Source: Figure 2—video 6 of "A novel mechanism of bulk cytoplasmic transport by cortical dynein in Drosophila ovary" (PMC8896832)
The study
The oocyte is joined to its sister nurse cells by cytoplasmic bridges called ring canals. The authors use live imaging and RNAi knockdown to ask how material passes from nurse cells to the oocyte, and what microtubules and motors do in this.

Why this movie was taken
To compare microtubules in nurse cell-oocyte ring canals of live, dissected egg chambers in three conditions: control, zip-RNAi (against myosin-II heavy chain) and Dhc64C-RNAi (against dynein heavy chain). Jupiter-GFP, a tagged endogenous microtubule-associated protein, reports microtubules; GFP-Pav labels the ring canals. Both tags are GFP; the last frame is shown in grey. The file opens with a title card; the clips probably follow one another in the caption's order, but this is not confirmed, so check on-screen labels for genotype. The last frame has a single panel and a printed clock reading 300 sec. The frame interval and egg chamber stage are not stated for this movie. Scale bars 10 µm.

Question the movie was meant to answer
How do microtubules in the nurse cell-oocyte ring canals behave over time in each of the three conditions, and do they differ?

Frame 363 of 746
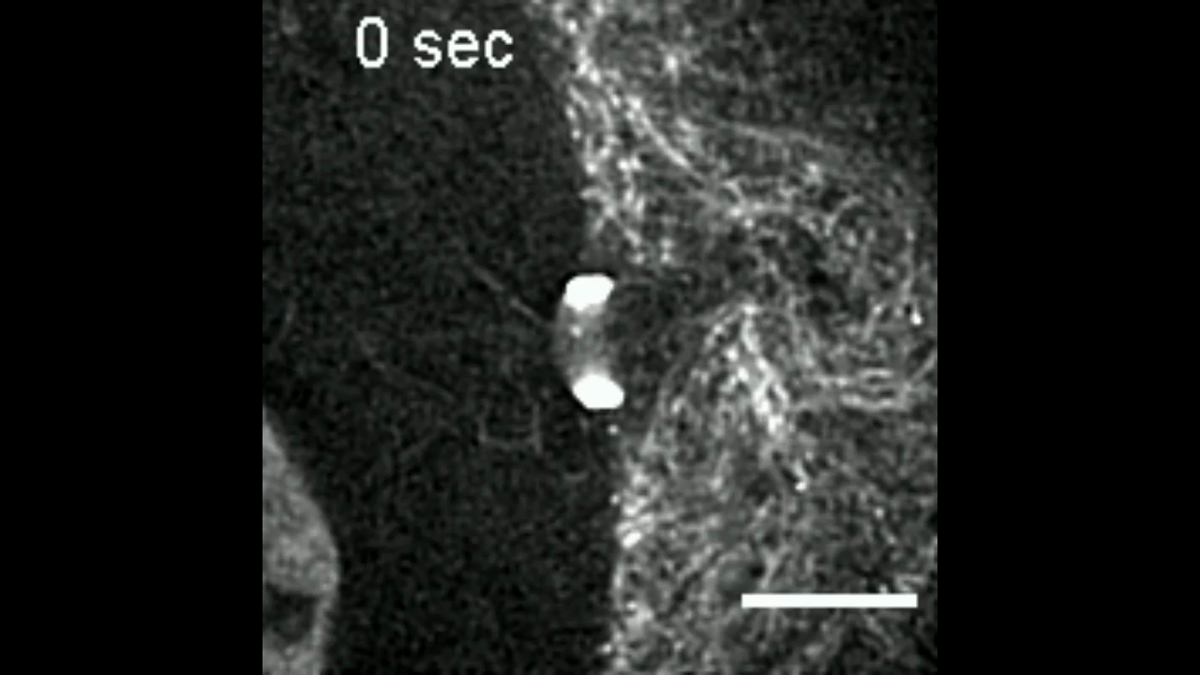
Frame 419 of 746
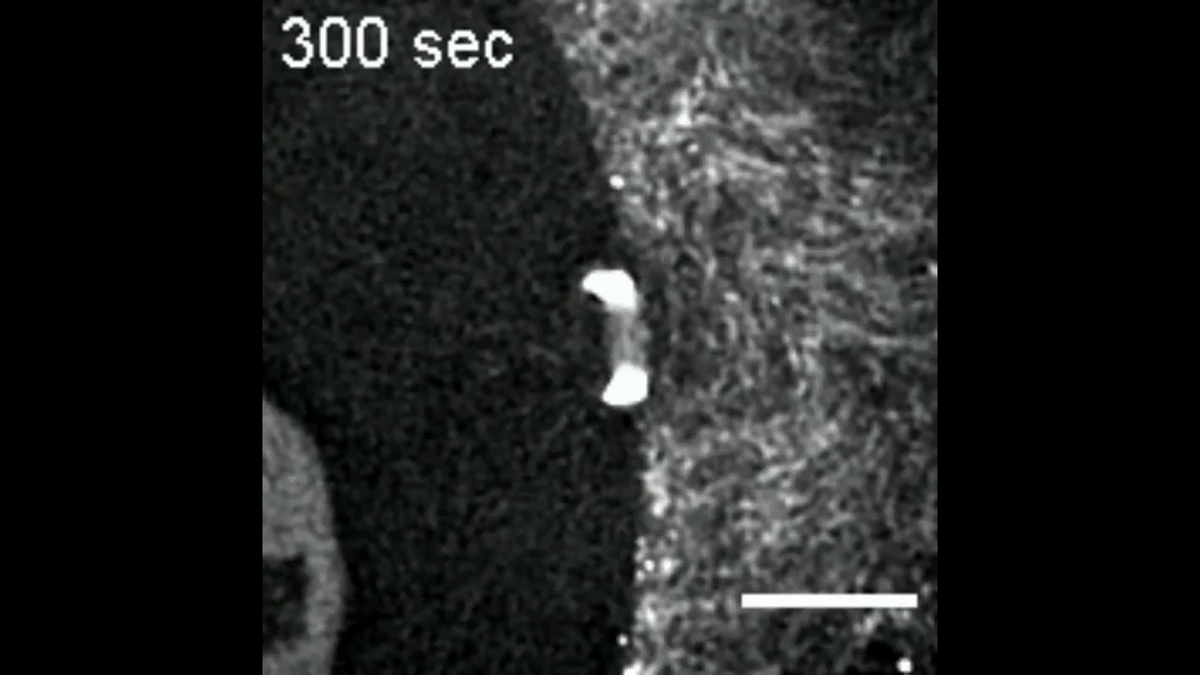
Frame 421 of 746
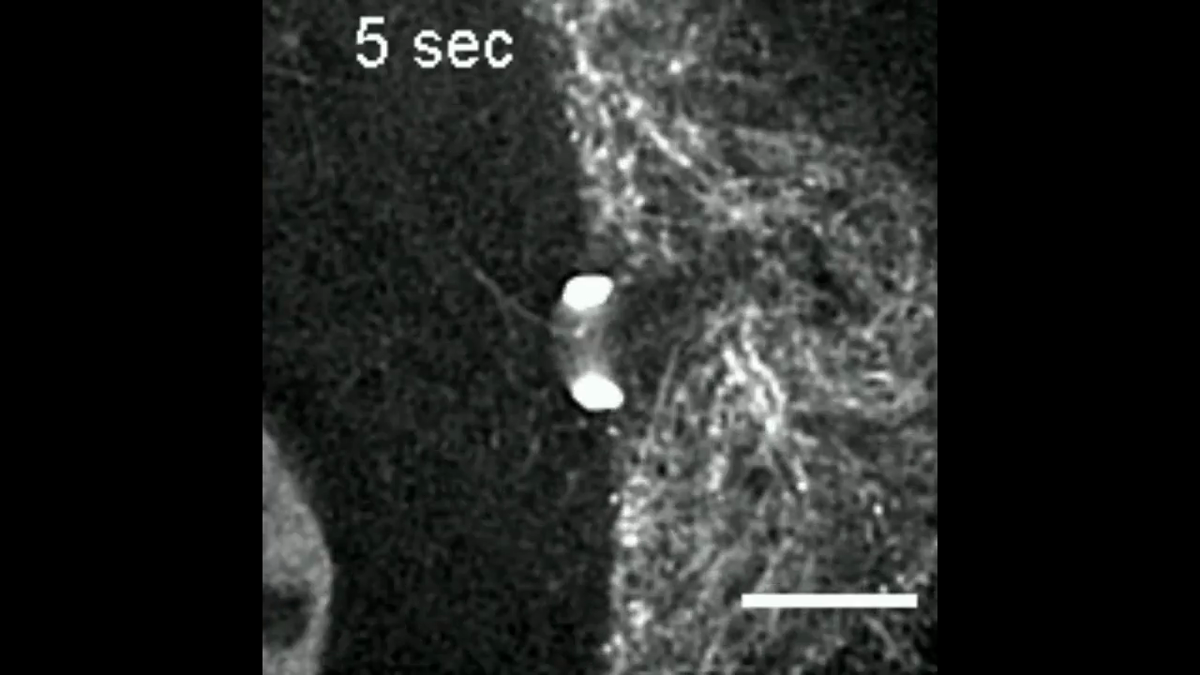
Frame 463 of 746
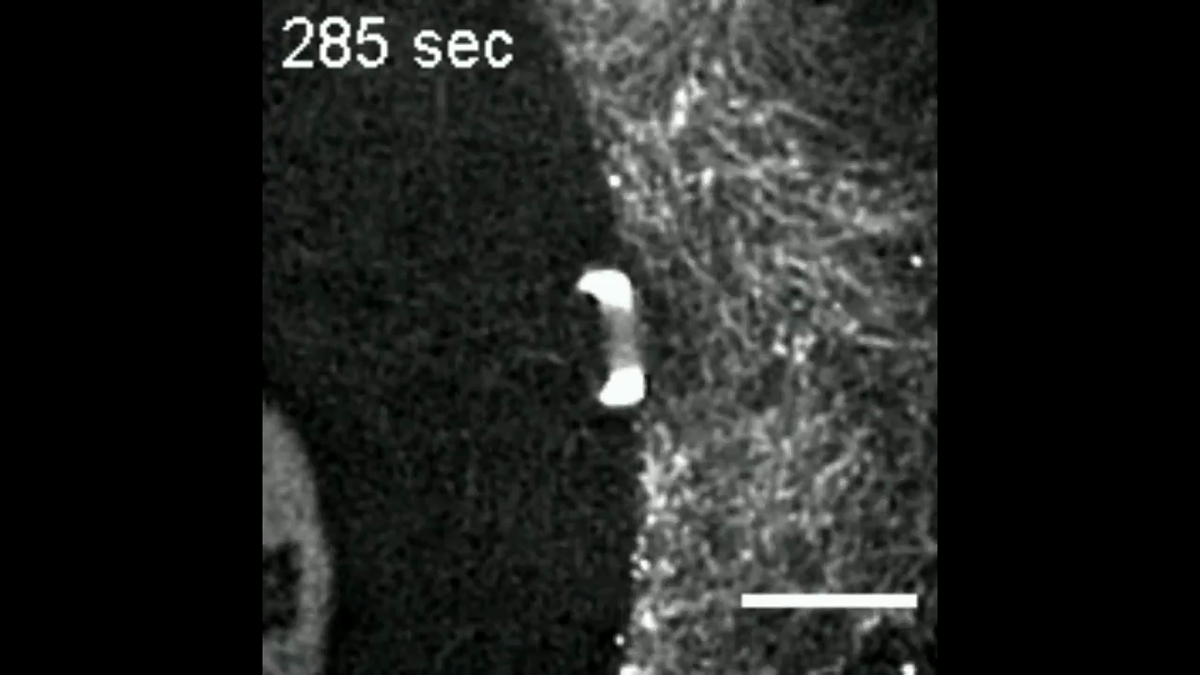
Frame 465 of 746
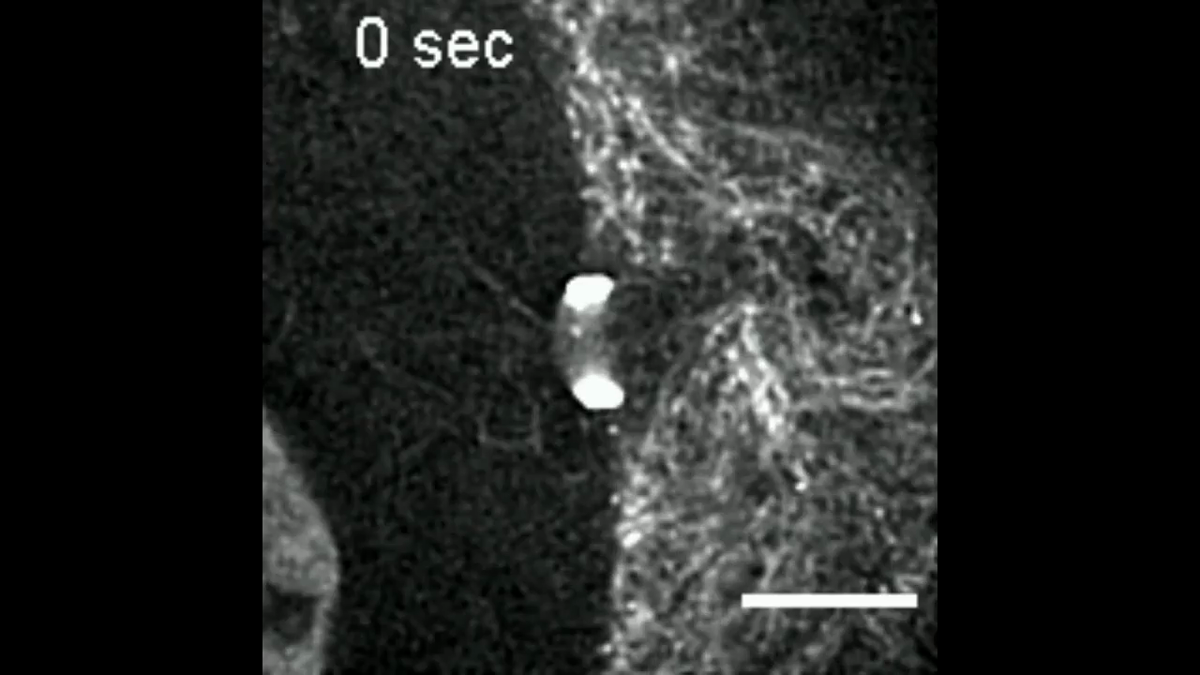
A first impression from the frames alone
A microtubule-poor pocket stays at the canal mouth while the network around it is rebuilt. Seen: a dim zone about 4 µm deep persists inside the canal for 300 sec, although the fibres bordering it go from a peak (0-20 sec) to an upright wall (about 80-165 sec) to a dispersed mesh (285-300 sec). The control mouth is less clearly emptied. Inference: entering cytoplasm may keep pushing filaments aside, so the pocket would be the footprint of a jet. If so, the oocyte network would work as a passive flow sensor, and inflow would continue with reduced myosin-II. A large organelle or missing cortical anchors at the opening could give the same picture.

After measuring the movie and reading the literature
A microtubule-poor pocket just inside the oocyte's bridge
Just inside one bridge from nurse cell to fly oocyte, in an egg chamber with reduced myosin-II, a pocket with few microtubules lasts for 300 seconds; similar pockets in two normal egg chambers show it does not need myosin loss, and it may be a plume of incoming nurse-cell cytoplasm.

The observation holds; its cause is untested. Inflow speed could not be measured in the zip-RNAi canal, no movie pairs a tracer with microtubules in that genotype, and pocket depth was not compared with flow across canals.

The oocyte's front end is packed with microtubules, while nurse-cell cytoplasm has few. In the single zip-RNAi canal a dim pocket sits inside the opening for the whole 300 s; frames 363-533 are that one recording shown three times. After tracking the ring and subtracting background, the mouth has 12-33% of the signal of the neighbouring anterior cytoplasm, and no window more than 6 µm from the canal axis is ever as dim as the mouth average. The pocket is about 5-6 µm deep, falling to 4.4-4.9 µm at the end, and mostly 7-9 µm wide where the canal is 5.8 µm. The border reorganises as the first reader described.

The pocket does not need reduced myosin-II. Of three control canals with the same label, two have a clear pocket (video 4 and fig3-video2) and one, in this movie, a weak and fluctuating one. With another label, EMTB, neither of two control canals shows a clear pocket: one has a mild dip, one mainly a gap in the cortical band.

Incoming microtubule-poor cytoplasm is the likeliest cause, at about 55%. In video 4 filaments enter the pocket and its wall moves into the oocyte. In fig3-video1, a control, a mitochondrial plume overlaps the microtubule dip. In the zip canal the pocket is mostly wider than the opening and border features drift inwards. Several results cut the other way: the dip under the plume is mild and the plume is skewed to one side; the zip pocket gets shallower at the end; the video 4 pocket partly refills; and the control canal of video 6 is only weakly emptied. A simple break in the anchored cortical array at the opening remains a serious rival (about 35%). Changing texture argues against a stationary organelle, though noise contributes. The Dhc64C-RNAi and stage 7 canals show no clear pocket, but their oocytes are too different to decide between these causes.

The paper reports the inflow and its independence of myosin-II. The passages and figures I read do not describe the pocket, and six literature searches and passages from two other papers gave no report of it. What remains is a modest, expected-looking feature. The 'flow sensor' reading goes beyond this evidence.

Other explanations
1. Missing cortical anchors at the opening (about 35% as main cause). For: the dense array hugs the anterior cortex, so an opening interrupts it; stage 9 EMTB shows mainly a gap in that band. Against: the zip pocket is mostly wider than the canal and 5-6 µm deep (1 canal). Not excluded.
2. Stationary organelle (about 5%). Against: zip pocket texture correlation falls to 0.33 in one 13 s step and about 0.1 by 40 s, but noise contributes and I did not run the flanks as a reference; filaments enter the pocket in video 4; mitochondria occupy the equivalent zone in fig3-video1.
3. Drift, focus, halo or display scaling (about 3%). Against: ring-tracked, flanks bright in the same frames, clear pockets in 2 control canals with a different ring marker.
4. Myosin-II loss causes or deepens the pocket. As a requirement it is ruled out by 2 control canals with clear pockets: video 4 ratio 0.02-0.33 and fig3-video2 about 0.3. A deepening effect cannot be tested with 1 zip canal; display saturation also prevents quantitative comparison between files.

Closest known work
Nearest: PMC8896832 (source; opened, keyword passages and figures). Same canals, inflow of microtubules and cargo, myosin independence. Left as new: only the description and size of the microtubule-poor zone on the oocyte side.
PMC4580948 (opened, keyword passages): model of the oocyte array from cortical nucleation; bears on the missing-anchor rival; returned passages do not treat the canal mouth.
PMC5125753 (opened, keyword passages): bicoid mRNA enters by dynein through ring canals; no pocket in the passages returned.
PMC4943857 (not opened; abstract): Shot/Patronin cortical foci hold oocyte microtubules; supports the anchor rival.
PMC7616086 (not opened; abstract): collective flows can deform long microtubules in fly oocytes; a related principle in a different flow.

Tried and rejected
First profiles used a wrong scale (28.5 px/µm, bar detection caught other bright pixels); redone. The depth search of a check was caught by ring glow (1.4 µm values) and replaced. Frame-to-frame correlation gave near-zero displacement everywhere: it neither supports a jet nor, at 13 s sampling, excludes one. The Dhc64C-RNAi clip and stage 7 canal were rejected as no-flow controls: no clear pocket, but by eye only, 1 canal each, with small oocytes organised differently. In video 6 control, the band thins away from the canal, so some distant windows are as dim as the mouth. Video 4 flanks are near display saturation, so its ratios are approximate. Canal positions in fig3-video1 and fig3-video2 were set by eye.

